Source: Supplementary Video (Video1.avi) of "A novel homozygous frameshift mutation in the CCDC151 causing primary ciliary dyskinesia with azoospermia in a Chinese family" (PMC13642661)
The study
The authors examine a 40-year-old man with lifelong respiratory symptoms and suspected primary ciliary dyskinesia, a disorder of motile cilia. Exome sequencing found that he carries a homozygous variant in CCDC151 (c.986dupT). They test his respiratory multiciliated cells, and the variant in cultured cells, with several structural and functional assays.

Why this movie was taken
It is the high-speed video microscopy of living nasal epithelium obtained from the patient by brush biopsy. Imaging is transmitted light in greyscale, with no fluorescent marker, on an upright microscope with a 40x objective at 37 °C. The methods give a recording rate of 500 frames per second; whether the 201 frames in this file keep that rate is not stated. Single panel, with no clock, scale bar or labels. The file has no caption; it is taken to be the patient sample because the text cites only one supplementary video. No control movie is mentioned.

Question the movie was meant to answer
Do the cilia of this patient's nasal epithelium move, and if so, how?

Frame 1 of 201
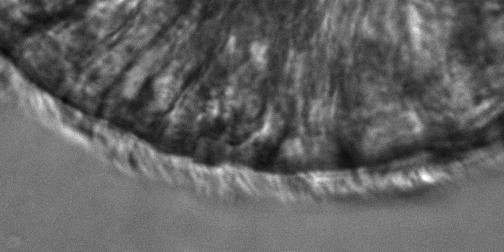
A strip of living nasal epithelium has folded so that its multiciliated cells are seen in profile: tall columnar bodies converge inward, their apical membranes form the dark curved border, and a carpet of cilia projects into the medium. Each motile cilium normally contains a 9+2 axoneme, whose outer and inner dynein arms slide neighbouring microtubule doublets. Anchoring and regulation turn that sliding into bending, and thousands of cilia coordinated in waves push mucus along the airway. Outer arms supply much of the power and set beat frequency. CCDC151 (also called ODAD3) is known from other work to help dock them on the doublets. The patient's single-base duplication should shift the reading frame, so docking probably fails in his cilia. This strip is assumed, not labelled, to be his; if it is, the movie tests whether such cilia still beat.

At this moment the cells have clearly built cilia: the fringe is dense and nearly continuous along the border, so any defect here is not a gross failure of ciliogenesis. Most cilia stand as slanted, fairly straight shafts, while one group on the left flank curves over, with its distal parts lying along the surface. Those postures could be phases of a beat or fixed resting shapes; a single frame cannot separate them.

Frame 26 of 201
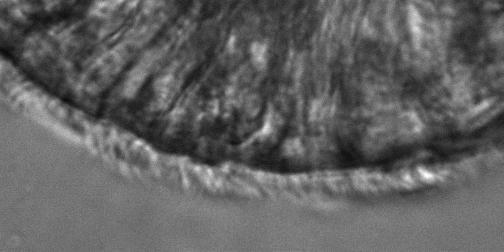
The cilia are moving, and the motion is active bending rather than drift: the columnar cell bodies stay in register while the fringe changes shape. On the right flank, a tuft leans progressively further along the surface until about frames 12 to 14, then swings back and by frame 26 is close to its starting posture. That is nearly one sweep and return in 25 frames. If the file kept 500 frames per second, the rate would be a little under 20 Hz, brisk against a mean near 10 Hz in healthy nasal brushings (PMC7545929); one return cannot establish it. Elsewhere the shafts also change tilt, and the central tips briefly extend beyond the fringe, so neighbouring groups appear to be at different phases.

Failed docking predicts something else. Truncating CCDC151 variants in other patients removed the outer arms (PMC4518893), and ependymal cilia of a mouse mutant were largely immotile (PMC6737950). A companion recording from the same study, in the same format, shows a dense ciliary fringe that hardly moves apart from slow shifts. So either some dynein drive survives the variant here, or this strip is not the affected one; transmitted light cannot decide.

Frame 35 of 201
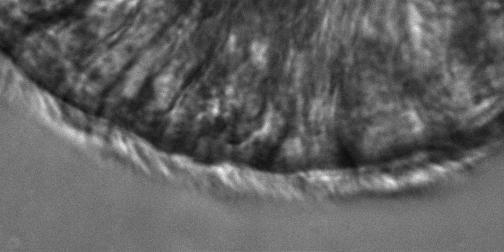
The cilia are bending together in local groups, which suggests that motors in neighbouring axonemes are active at similar phases. Between the previously curved group and the middle of the border, steep, overlapping cilia tilt over within about nine frames and end as nearly parallel, straight shafts leaning along the apical surface. Several adjacent cells share this lean, consistent with hydrodynamic coupling and a common basal body orientation, though both are inferred here.

The curved group also changes, with distinct slanted shafts appearing near its bases, so its earlier posture was at least partly a phase of movement. On the opposite flank, the tuft that had swung back leans along the surface again, which supports repeated beating. At 500 frames per second, the tilt would take about 18 ms. Fairly straight shafts might suggest an effective stroke, but this profile cannot establish stroke direction, full amplitude or normal waveform, and movement alone does not show that outer arms are intact.

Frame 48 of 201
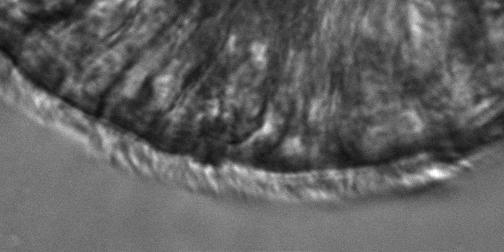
The cilia are leaving their leaning phase group by group, so the dyneins are cycling bending and return rather than holding the axonemes in one posture. Along the middle of the border, the shared lean breaks up into shorter, steeper shafts by about frame 44. The right-flank tuft runs later: its tips reach furthest along the surface around frames 39 to 41, then draw back while the tuft thickens, probably as its shafts overlap. This order suggests a phase lag between neighbouring cells, as in a metachronal wave, though one passage cannot prove a regular one.

That tuft's previous furthest lean fell midway through the first interval, so the extremes are roughly 25 to 30 frames apart. This supports the earlier beat estimate: about 17 to 20 Hz if 500 frames per second holds. Such repeated, coordinated beating further argues against complete loss of motor activity, but does not reveal which dynein arms drive it.

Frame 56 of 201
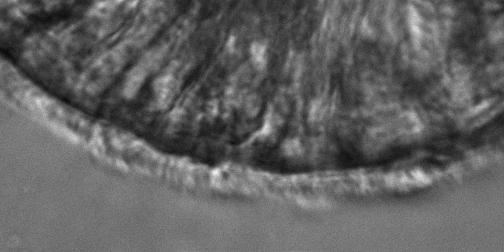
The axonemes keep cycling, and the neighbouring groups are at different points in the beat. The right-flank tuft continues the withdrawal begun after its furthest lean near frames 39 to 41: its extended tips shorten, and by frame 56 it is a blunter, thicker bundle. Its return has therefore taken about 15 frames, somewhat longer than the 11 or so it needed to lean out from its blunt posture near frame 28. That is a weak hint of a quicker sweep in the direction of the lean and a slower recovery back.

On the left flank, cilia arch over a clear gap around frames 51 to 53, then the gap closes by frame 56. These shafts can thus bend sharply as well as tilt, probably because dynein activity switches between sides of the axoneme. A similar gap passed beneath the same cilia near frames 21 to 24, about 30 frames earlier, so this flank repeats at roughly 17 Hz if 500 frames per second holds. Meanwhile central tips protrude beyond the fringe, again out of phase with the flanks. Which dyneins remain is still unresolved.

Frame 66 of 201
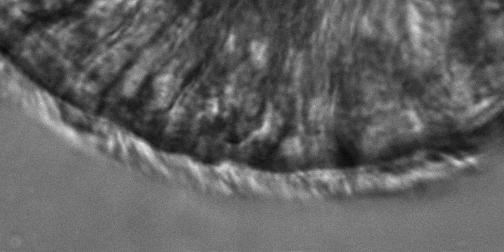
The cilia on the left-central border pass from a strongly curved phase to a straight one, which means their axonemes first concentrate bending and then release it. Through frame 61 the shafts curl around small gaps close to the apical membrane. By frame 63 they are uncurling, and by frame 66 they project as nearly parallel shafts leaning toward the middle of the border. Curling followed by straight extension resembles a recovery stroke giving way to an effective stroke, so this group shows the shape asymmetry that the right tuft's timing only hinted at, though stroke direction remains a guess.

Cilia further out on the left are still arched over a gap at frame 66, consistent with a phase lag along the epithelium. The right-flank tuft again reaches far along the surface, in a posture it last held near frame 38, about 28 frames earlier: near 18 Hz at 500 frames per second. The left-central cilia last stood straight near frame 35, about 31 frames before, so the two flanks may not share one rate. Regular cycling with changing curvature means doublet sliding is still being regulated and converted into bending, but does not show whether outer arms are normal.

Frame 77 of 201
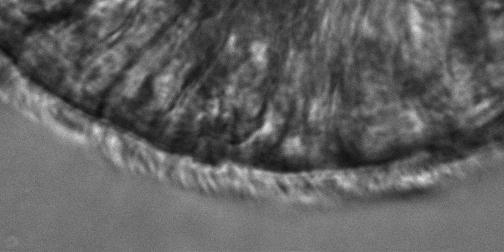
The axonemes complete another switch in bending direction, and the right-flank tuft goes from full reach into withdrawal. Its cilia stay far extended along the surface to about frame 69, gathering into a tight bundle, and the bundle then draws back steadily through frame 76. At frame 77 it is abruptly a blunter, looser fringe, but every ciliary group jumps at that step by about six frames' worth of motion, as if frames are missing. The sudden loosening is therefore not a fast stroke; with the gap counted, this return lasts about as long as the previous one.

On the left-central border, the straight shafts keep leaning toward the middle through about frame 71, then become shorter and more upright, consistent with the next recovery phase. Further out, cilia form a clear arch around a gap by frame 77, in nearly the posture of frame 51. That is 26 recorded frames, or about 32 once the jump is allowed for, near 16 Hz if 500 frames per second holds. The motors are still switching rhythmically, though this cannot identify which arms contribute.

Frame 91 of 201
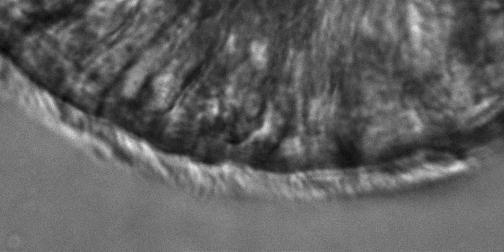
The left-central axonemes run through another full switch, curling and then straightening, which strengthens the case for separate recovery-like and effective-like phases. Between frames 79 and 84 their shafts bend into loops around small gaps just outside the apical membrane. By frames 89 to 91 they are straight, parallel shafts leaning toward the middle of the border. Their curling lasts at least five frames and extension takes roughly five, so the timing asymmetry is modest at this sampling.

The same straight posture appeared at frame 66. Allowing for the six or so frames missing after frame 76, that is about 31 frames earlier, or 16 Hz if 500 frames per second holds. The sweep toward the middle starts beside the boundary with the outer-left cell near frame 86 and reaches the inner left-central cilia by about 90, probably a short metachronal lag passing between cells. The right-flank tuft extends from about frame 84 and is far out again by 90, which matches its earlier 28-frame period once the jump is counted.

Such repeatability means bend switching is stable over several cycles, though it says nothing direct about how many outer arms remain docked.

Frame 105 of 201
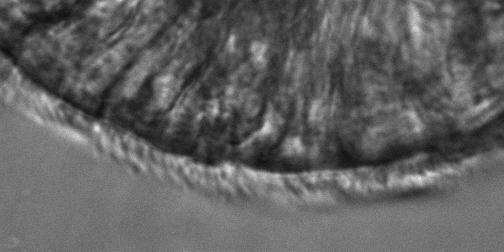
The left-central axonemes finish another extended phase and begin to curl again, so bend switching continues on schedule. Their parallel shafts hold their lean toward the middle until about frame 100, then break up into shorter, curved shafts around small gaps by frames 103 to 105. The same early curl was under way at frames 74 to 76, about 30 frames earlier with the missing frames counted, so this group keeps its period near 31 frames.

On the outer left, cilia still lie along the surface while their neighbours stand extended, and the cleft between the two phases shifts outward, away from the middle, between frames 91 and 98. The shafts bordering the cleft are themselves swinging outward at this time, so the shift probably records their withdrawal rather than a wave passing between cells. Wave direction is therefore unsettled on this flank.

The right-flank tuft begins to draw back at about frames 91 to 93, then shortens and loosens until about 105. That return takes about as long as the one from frame 41 to 56. Its beat is therefore regular in both timing and return speed, as expected if the same motors switch in each cycle.

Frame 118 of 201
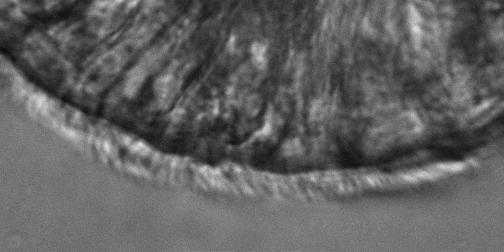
The left-central axonemes stay in the curled, recovery-like phase for most of this interval. Their shafts bend over from about frame 107, a gap opens beneath them by 109 to 111, and gaps persist at 118. Curling for roughly a dozen frames makes recovery look longer than the five-frame minimum I gave at frame 91, probably because dynein activity must carry a bend along each shaft before it can extend.

The straight posture last seen at frames 89 to 91 has not returned here by 118, which fits a period near 31 frames rather than a delay. Cilia somewhat nearer the middle already form parallel, leaning shafts by 116 to 118, so neighbouring groups differ in phase, though one lag does not give a wave direction.

The right-flank tuft runs on a shorter cycle: it lengthens from about frame 109 into a tight, far-reaching bundle by 116 to 118, about 28 frames after its last extreme at 90 (18 Hz at 500 frames per second). The two flanks thus seem to beat at slightly different rates, without evidence that any group is stalling.

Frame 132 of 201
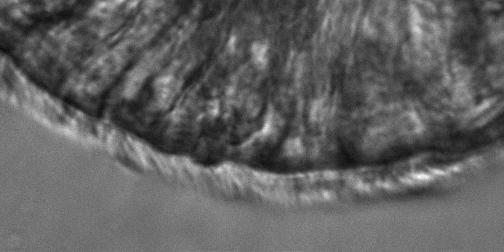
The left-central axonemes finish their recovery-like phase and extend. Their curled shafts begin opening around frame 120, lie straight and parallel by 123, and still lean toward the middle at 132. The previous extended posture was established at frames 89 to 91, so this cycle took about 32 frames, near 16 Hz if 500 frames per second holds. That equals the interval before it once the missing frames are counted, so the group is keeping a steady pace.

The sweep is nearly shared along the left flank: outer-left cilia straighten at about frames 119 to 121, only a frame or two from their left-central neighbours. Such close timing is consistent with hydrodynamic coupling, but it leaves little lag from which to read a wave. Further along, right of the middle, shafts are shorter and curved around gaps by 130 to 132, at a different phase.

The right-flank tuft withdraws from about frame 118, blunting by 125 and splitting into separate slanted shafts over a gap by 130 to 132. It is still in its recovery-like swing as this interval ends. Bend switching remains brisk on both flanks, but the dyneins driving it are still unidentified.

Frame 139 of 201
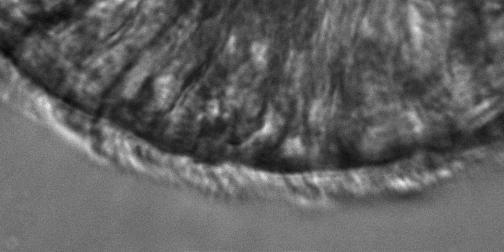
The outer-left cilia converge into one long, leaning bundle, so their axonemes now bend nearly in step. Through frame 134 their shafts overlap loosely; between 135 and 138 they align into a smooth arch over an open gap, with tips reaching past the boundary with the next cell. At 500 frames per second this takes about 6 ms. The shafts are swinging outward, away from the middle, while they arch, so this is more likely a recovery-like phase than an effective stroke. A similar gap opened near frame 103, about 31 frames earlier.

The left-central shafts, straight and leaning at 132, break into shorter, curved ones by 137 to 139, entering the recovery-like phase too. Both groups also straightened within a few frames of each other near 120, so they run almost in step, and no outward wave needs to be invoked.

The right-flank tuft completes its withdrawal to a blunter bundle by 137 to 139, while faint tips at its far end already begin to sweep out again. Bending continues everywhere along the border.

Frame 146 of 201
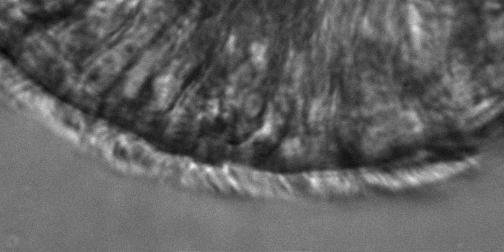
The left-central cilia deepen their recovery-like curl. Small gaps near the apical membrane at frame 139 become distinct loops by 143 to 146, and the clearest of them drift outward, carried by shafts that are themselves swinging away from the middle. The outer-left bundle, smooth and aligned at 139, meanwhile loosens and breaks into curved shafts with gaps by 145 to 146. Nearer the middle, blurred overlapping shafts resolve into straight, parallel ones by 144 to 146, about 28 frames after the same posture at 116 to 118. Straight shafts beside curled ones show that neighbouring groups hold different phases, as metachrony requires. Because the gaps move with the shafts, though, their drift does not by itself give a wave direction.

The right-flank tuft lengthens from about 141 into a tight, far-reaching bundle by 144 to 146, also about 28 frames after its last extreme (near 18 Hz at 500 frames per second). Its outermost cilia began the sweep near frame 137 and those nearer the middle followed by about 143. There the phase does appear to travel against the lean.

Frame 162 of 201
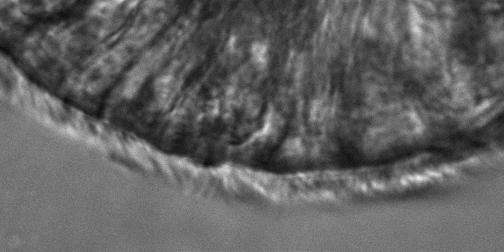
The left-central axonemes finish their curl and extend rapidly. A loop persists near the apical membrane at frame 149, opens by 151, and gives way to straight, parallel shafts leaning toward the middle by 154, a lean still present at 162. This opening takes about five frames, again faster than the preceding curl, as expected for an effective-like stroke. The previous extension was in place by 123, so the cycle again lasted about 31 frames (near 16 Hz at 500 frames per second), the same steady pace as before. Outer-left cilia straighten at nearly the same time, by about 152 to 154.

The middle cilia, already straight at 146, lose their distinct shafts toward the right from about 157. On the right flank, the tuft begins to withdraw near frame 148: its bundle shortens, then splits into a row of slanted shafts by 156 to 162, while a gap opens beneath them from about 154. Their curl as they swing back resembles the recovery-like phase on the left. Motors on both flanks therefore keep switching, with neighbouring cilia well coupled, but this does not show intact outer arms.

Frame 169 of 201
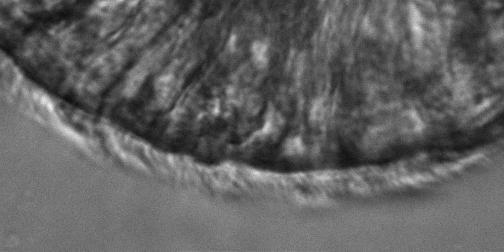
The outer-left axonemes come back into step, repeating the convergence seen at 135 to 138. Their cilia overlap loosely through about frame 165, then align by 167 to 169 into a smooth, leaning bundle arched over a gap. The repeat comes about 31 frames later, near 16 Hz if 500 frames per second holds, matching the pace of the left-central group. As before, the bundle forms while these shafts swing away from the middle, some 15 frames after they and their inner neighbours stood straight. It therefore looks like the recovery-like part of their own cycle rather than a late arrival of their neighbours' extension.

The left-central shafts, meanwhile, bend around gaps from about 164, entering the same phase. Just right of the middle, a gap persists near the ciliary bases from 165. On the right flank, the tuft sweeps outward again: its tips thin and reach far along the surface by 168 to 169, but they have not yet gathered into the compact bundle that preceded earlier withdrawals. The flanks seem to beat at slightly different rates, about 31 frames on the left and 28 on the right, while each remains locally coordinated.

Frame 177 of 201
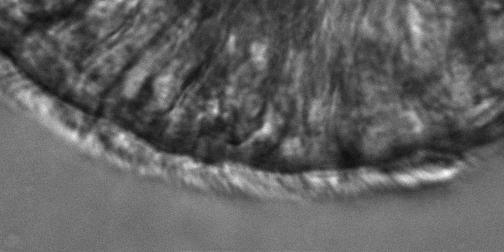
The left-central axonemes re-enter the recovery-like curl while cilia nearer the middle extend, repeating the sequence of 139 to 146. Shafts just inside the boundary with the outer-left cell bend into a loop around a clear gap by frame 172, and gaps persist there through 177. The middle cilia, loosely overlapped at 169, resolve into straight, parallel shafts by about 174. That is about 29 frames after the same pairing, near 17 Hz if 500 frames per second holds, so the left and middle keep similar paces.

The outer-left bundle holds its smooth arch until about 173, then loosens and blurs by 176 to 177, probably as its cilia begin to straighten at slightly different moments.

The right-flank tuft reaches its furthest compact lean at 173 to 174, about 28 frames after its last extreme, then starts back: by 176 it is a bent bundle over a gap, shortening gradually thereafter. The turn is quick, within two or three frames, suggesting that the cilia in the tuft switch bend nearly together, without identifying the dyneins driving it.

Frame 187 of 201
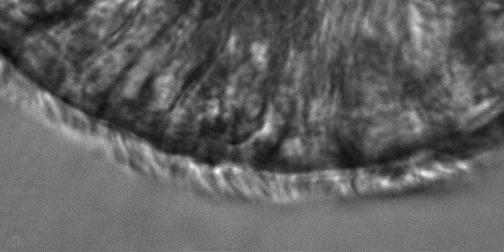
The left-central axonemes complete another cycle, releasing their recovery-like curl in a fast extension. Loops remain near the apical membrane through frame 182, a cleft opens by 184 to 185, and straight, parallel shafts lean toward the middle by 187. That opening again takes about five frames. Earlier extensions were in place by 123 and 154, so the interval is now about 33 frames, near 15 Hz if 500 frames per second holds. Shafts on the cleft's outer side straighten at 184 while those just inside it are still curved, so here the extension passes toward the middle, in the direction of the sweep.

The outer-left cilia lose their aligned bundle and straighten into separate, slanted shafts with gaps near their bases by 184 to 187, as they did near 120 and 152. They thus extend at about the same time as their inner neighbours.

The right-flank tuft's compact bundle splays into short, separate shafts by 184 to 187, probably as its axonemes fall out of step during withdrawal. Motor activity persists on both flanks, with its dynein source still unresolved.

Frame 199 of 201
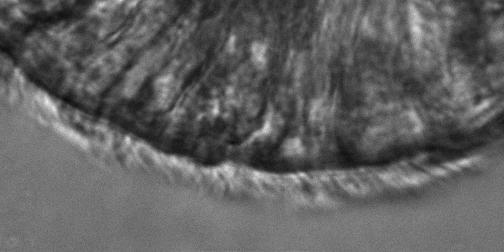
The cilia on both flanks approach the end of another cycle, with the right flank still slightly ahead of the left's pace. Its splayed tuft gathers gradually: separate shafts lengthen over a gap that closes by frame 193, then form a tapered, far-reaching bundle by 199. The tuft looked like this at 169 to 171, about 28 to 30 frames earlier (17 to 18 Hz at 500 frames per second), against about 31 frames on the left.

On the left, a loop near the boundary with the outer-left cell appears by 191 and shifts outward through 195, along with shafts that are swinging the same way. Outer-left cilia then realign over a gap by 197 to 199, some 30 frames after their last convergence, again in the recovery-like part of their beat.

These axonemes have sustained rhythmic bending throughout. If this is the patient's sample, the variant has not abolished motility here, perhaps through residual outer arms or inner-arm drive. The nearly still cilia of the companion recording make a control origin at least as plausible. Beating alone neither proves normal docking nor measures mucus transport.

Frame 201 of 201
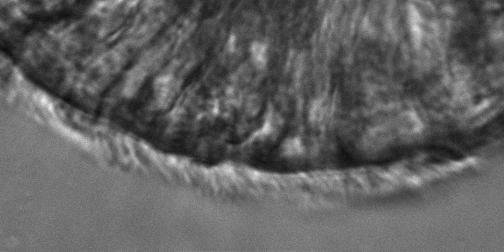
The axonemes are still mid-cycle when the recording ends, and two frames (4 ms at 500 frames per second) are long enough to show them bending but not to complete a phase. The outer-left cilia hold their aligned arch over the gap, while their inner neighbours resolve from overlapping cilia into separate, slanted shafts. An aligned outer bundle beside separating inner cilia resembles frames 139 and 169, roughly 31 frames apart, so this group keeps its pace, though whether these shafts are about to curl cannot be followed.

On the right flank, the tuft's tips still reach far, and a gap shows beneath the distal parts, as it did at about frames 170 to 172, just before the compact bundle of the previous cycle formed. The tuft is therefore probably finishing its outward lean, and any withdrawal falls after the recording.

Motility thus persists to the end, without stalling on either flank. Whose cells these are, and whether their outer arms are docked, remain questions for sample records, ultrastructure or immunostaining.

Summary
Multiciliated nasal cells propel fluid when axonemal dyneins slide doublet microtubules and the axoneme converts that sliding into bends; neighbouring cilia coordinate through the fluid. Here a dense ciliary carpet bends actively on nearly stationary cell bodies throughout 201 frames (about 0.4 s if 500 frames per second holds). About six frames seem to be missing between 76 and 77, so intervals across that step are longer than they look. Left-central cilia alternate between curling near the apical membrane (frames 79–84, 107–118, 143–149) and straight, leaning shafts (35, 66, 89–91, 123, 154, 187). Extension often takes about five frames, and curling usually takes longer, resembling effective and recovery strokes. With the gap counted, their cycle stays at 31–33 frames, near 16 Hz. The right-flank tuft reaches far at about 13, 40, 68, 90, 118, 146 and 174, a steady 28 frames, near 18 Hz. On the left flank the sweep starts beside the outer-left boundary and spreads both ways within a few frames. On the right it usually starts at the far end and reaches cilia nearer the middle several frames later. No group visibly stalls, and bending continues at frame 201.

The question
Yes, these cilia move: they bend rhythmically and in locally coordinated groups, with changing curvature and short phase lags between neighbours. Motility is answered clearly by the repeated right-flank extensions (40, 68, 90, 118, 146, 174) and left-central curl-to-straight cycles (79–91, 143–154, 172–187). Whether they are this patient's cilia is not answered. A second recording from the same study (Video2.avi), in the same format, shows a dense fringe that hardly moves: its fluctuation in the beat range is under 1% of that seen here, with only slow shifts. That recording fits loss of CCDC151 better, so this movie may be the control. How the cilia move is answered only partly. The 16–18 Hz estimate depends on an unconfirmed frame rate; it would be above the mean near 10 Hz in one set of healthy nasal brushings (PMC7545929). Stroke direction, full amplitude and normality of waveform cannot be settled from one profile. Mucus transport was not measured, and the movie cannot show whether outer dynein arms are present.

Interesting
1. One strip beats vigorously and the other hardly moves. Truncating CCDC151 variants in other patients removed the outer arms (PMC4518893), and ependymal cilia of a mouse mutant were largely immotile, with occasional slow, stiff patches (PMC6737950). The simplest reading is that the still strip is the patient's and this one a control, which the files do not state. If this strip is his, residual protein, partial docking or inner-arm drive would be needed. Test by checking sample records, genotyping, CCDC151 and DNAH5 immunostaining, and electron tomography.

2. On the right flank the sweep usually passes from the far end toward the middle, against the shafts' lean, as in antiplectic metachrony. On the left it spreads both ways, and the drifting gaps there follow the shafts' own swing. I am fairly confident of the right-hand order, less of the wave type: stroke direction is inferred, and mucus-covered tracheas showed mainly symplectic waves (PMC8827335). Test with top-view recordings, bead tracking and phase maps.

3. The left flank cycles in about 31 frames and the tuft in 28, both before and after the missing frames, so neighbouring patches probably keep their own rates. Local load, ATP supply or uneven motor content could contribute. Confidence is moderate over six cycles. Test with longer recordings, varied viscosity and per-cell frequency maps.

